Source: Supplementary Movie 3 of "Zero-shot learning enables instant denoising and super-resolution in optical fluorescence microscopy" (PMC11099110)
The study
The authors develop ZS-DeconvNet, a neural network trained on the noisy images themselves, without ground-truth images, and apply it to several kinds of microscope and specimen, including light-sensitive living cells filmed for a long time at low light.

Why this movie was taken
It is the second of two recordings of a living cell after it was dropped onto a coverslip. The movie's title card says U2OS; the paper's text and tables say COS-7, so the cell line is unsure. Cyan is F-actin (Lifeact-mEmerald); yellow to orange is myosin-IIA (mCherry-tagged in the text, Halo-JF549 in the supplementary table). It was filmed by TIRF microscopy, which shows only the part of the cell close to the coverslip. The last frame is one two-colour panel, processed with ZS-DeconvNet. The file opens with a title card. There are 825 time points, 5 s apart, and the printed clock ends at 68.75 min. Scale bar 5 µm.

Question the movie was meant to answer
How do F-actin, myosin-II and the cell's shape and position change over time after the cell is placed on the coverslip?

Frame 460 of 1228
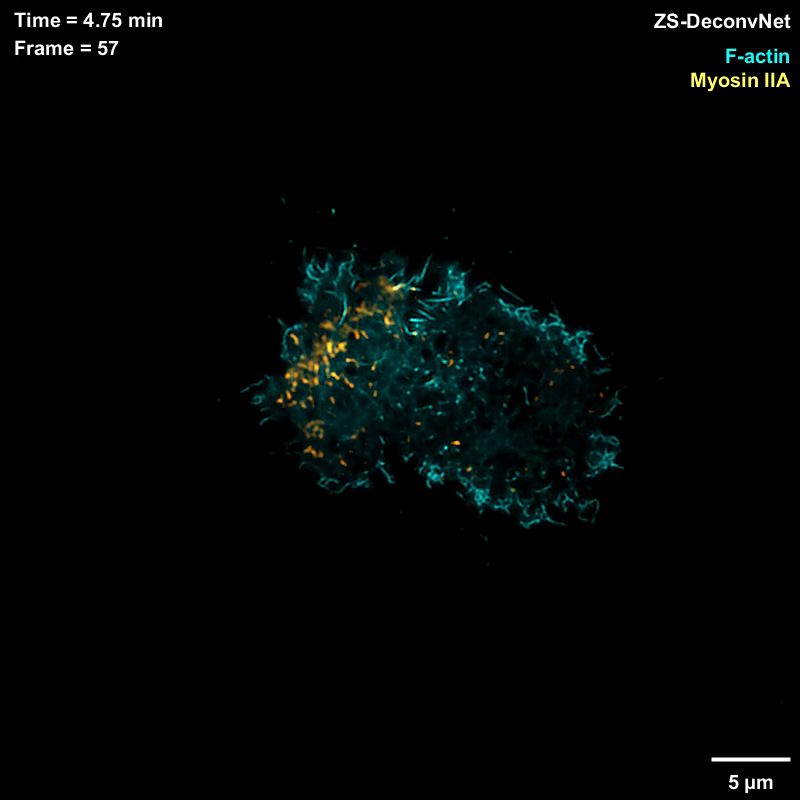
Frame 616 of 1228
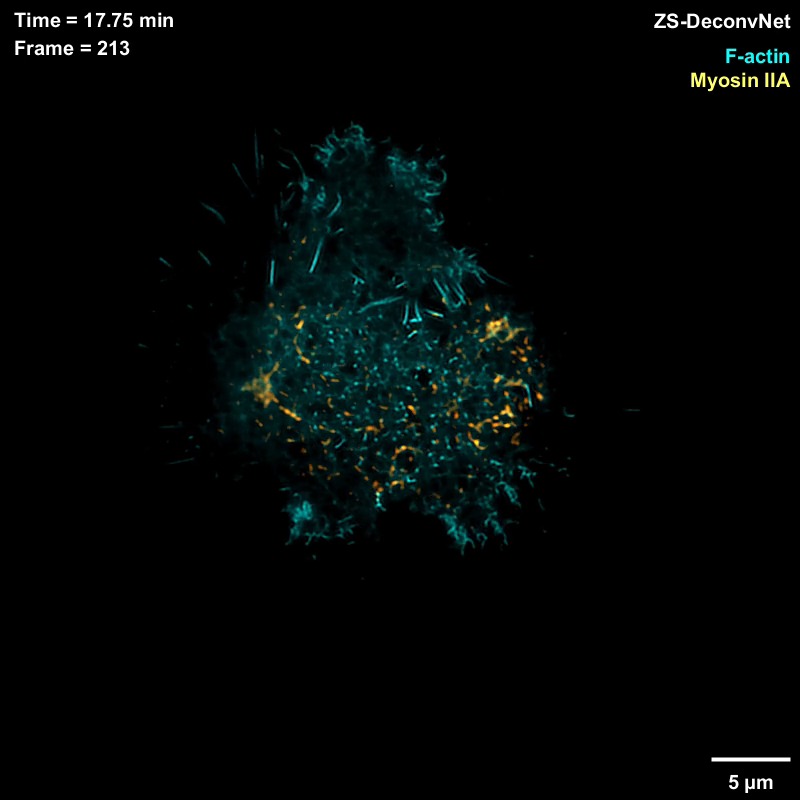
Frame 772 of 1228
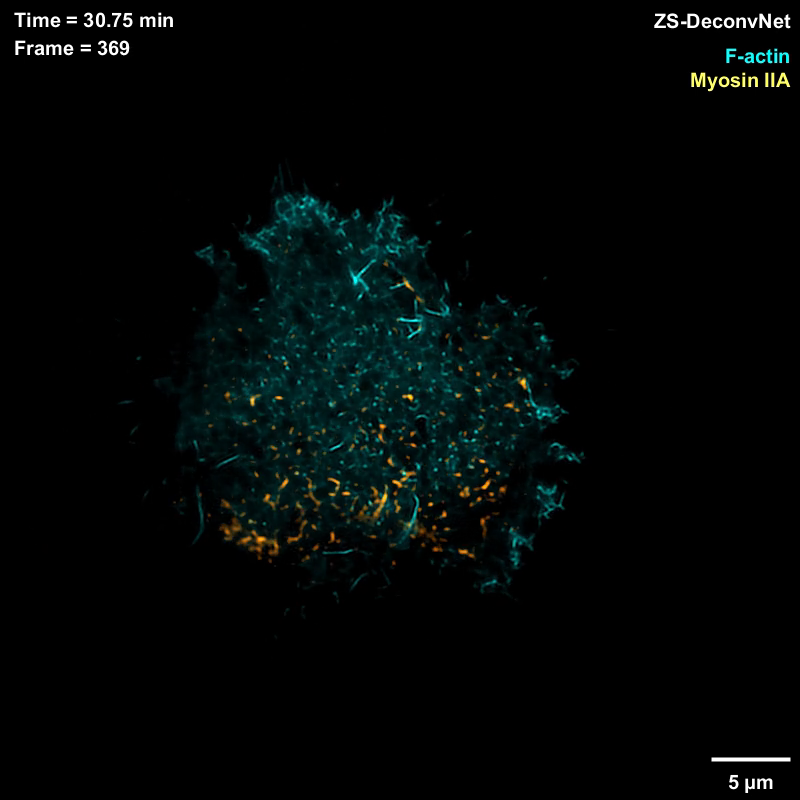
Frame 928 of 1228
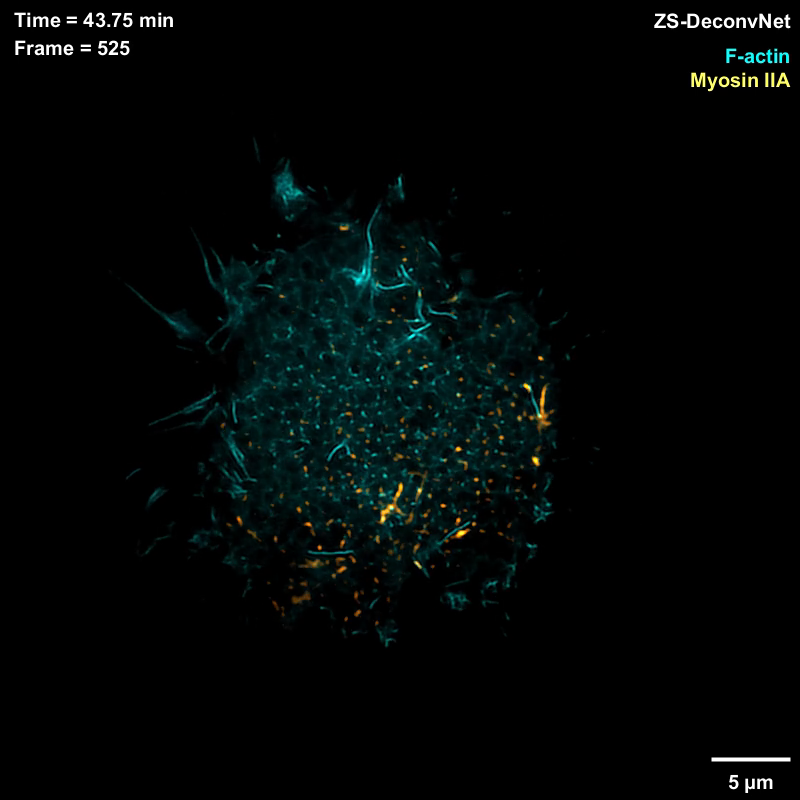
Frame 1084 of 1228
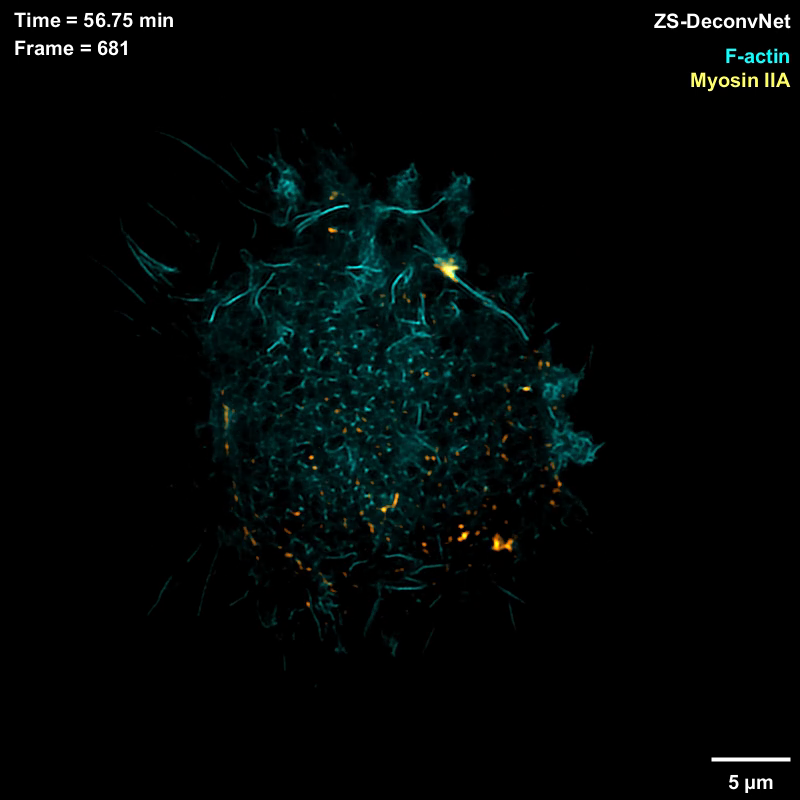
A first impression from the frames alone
One fan of short F-actin bars holds the same patch of glass for nearly an hour. A small group of short, straight F-actin bars appears at about 4.5-4.75 min. Bars are seen at the same place, within roughly 1 µm, in nearly every sampled view to about 60 min. Individual bars change number and angle, but the site does not move while lobes extend and withdraw around it. The notes follow the V-shaped bundle only from about 22 min and do not mention this older site. The cell may have chosen a lasting adhesive anchor in its first 5 min and organised later bundles (V bundle, arches, cable) around it. That would help explain why strong one-sided myosin-IIA never produced migration. Position and recurrence are seen; adhesion and anchoring are inferred.

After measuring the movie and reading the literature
Tiny actin bars stay put for an hour
In one freshly landed cell whose edges repeatedly push out and pull back, a tiny patch of actin bars stays on the same spot of glass for the whole 66 minutes analysed; it is probably, but not provably from this film, an early adhesion that never let go.

Whether the actin described here is an adhesion, and whether it holds the cell, cannot be tested in this film: there is no adhesion marker, no force measurement and no perturbation. What can be tested is place and duration, in one site of one cell.

A cell that has just landed pushes lobes out in one direction after another, and its footprint's centre wanders over about 11 µm without leaving. Beneath this, two short straight F-actin bars stay where they were. They are present at 2.67 min and still there at 68.75 min, longer than the first reader claimed. In 267 of 267 sampled frames an actin piece at least half a micrometre long lies on the lower bar; the upper bar is missing for at most 1 min. None of 300 random points elsewhere under the cell does this. The kymograph is straight for the hour, and the 0.2-0.3 µm of movement is largely shared with the neighbouring cortex.

The bars are not unchanged. They shorten to stubs at about 11-20 min and lengthen again, and after about 38 min longer bundles cross the place. With a stricter length cut the lower bar passes in 79% of frames, and two neighbours pass in 88% and 72%. So this is the most continuous of a row of lasting spots, several of them along the margin the cell had in its first 5 min.

The plainest reading is a small early adhesion left in place as the margin moved on. A feature of the collagen coating could do the same or cause it. Myosin-IIA was higher than average at the site at first and ordinary or low later, so a contractile origin is open.

The larger claim, that this spot anchored the cell and organised later bundles, is not supported. Nearby bundles do end at it, but the V bundle has its own base 5 µm away and the cable does not pass through.

The source says cells crawl around their contact site, without marking or measuring the bars; Fig. 2c,d shows the cell with other features outlined. The nearest paper opened tracked an adhesion for 49 min in a spread fibroblast; short ventral bundles tied to adhesions are also known. What is left as new is one actin site kept from the first minutes of filming through an hour of edge cycling. The companion movie cannot test it. It is a modest, clean lead.

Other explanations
1. A feature of the collagen-coated coverslip (fibril, clump, scratch) templates actin at one place: about 0.2. For: collagen coating, fixed position. Against, weakly: bars change number and length and new bars join. Not testable: substrate not imaged; may coexist with adhesion.
2. General stationarity of the ventral cortex: about 0.1 as the whole explanation. For: site and cortex drift together and puncta rows at y 368 and 388 recur. Against: a punctum at (414,388) is >=0.5 µm in 15% of frames and 0/300 null points match the site; puncta correlation is 0.12 at 30 min against 0.41.
3. Camera, network or display artefact: <0.05. Against: dark outside the cell (mean 0.03), no repeated frames, length and angle change, and slow movement with the cortex rather than a pixel-fixed pattern. Not testable: no raw images after 2.67 min.
4. Unrelated bars passing with long gaps: rejected at 15 s sampling (0 of 267 frames empty at the lower bar). Exchange of filaments or bars within 15 s is not excluded.

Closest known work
Nearest: PMC3136503 (opened): paxillin TIRF in NIH 3T3; most adhesions last under 10 min, many longer, one followed for 49 min, with a stationary phase. Same: small, stationary, long-lived. Differs: adhesion marker, already spread cells. Left as new: one place kept in actin from within 3 min of filming to 68.75 min while the edge cycles, in one cell.
PMC7877910 (opened): U2OS/MEF cortical stress fibres, short ventral bundles tied to small adhesions and formed with myosin-IIA pulses. Same: short ventral bars, possible early myosin. Differs: described as dynamic.
PMC4167701 (opened): filopodia shaft adhesions mature only next to cycling lamellipodia. Same: adhesion under a cycling edge. Differs: integrin marker, fibroblast edge.
PMC4040925 (opened): stationary adhesions maintained by exchange. Differs: biochemical question.
PMC6310885 (opened): isotropic and anisotropic spreading; no fixed early site in the passages read.
PMC11099110 (source; opened): crawling around the contact site.

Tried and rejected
Gaps: none at the lower bar. Fixed pattern, splices, repeats: not seen. Drift: the site and nearby cortex move together in x by about 4 px; stage drift and creep cannot be separated. Tracing before 2.67 min: panel registration r = 0.99, but only a dense actin band is seen there, so the bars cannot be followed earlier. Movie 2 persistence map: top scores were printed text and the span is too short. Anchoring: footprint centroid ranges over 309-481 px in x without net departure and the site stays 3.3-6.5 µm inside the edge, which fits holding by something but not by this site in particular. Literature: 10 searches; several returned unrelated papers, so absence in print is not shown.

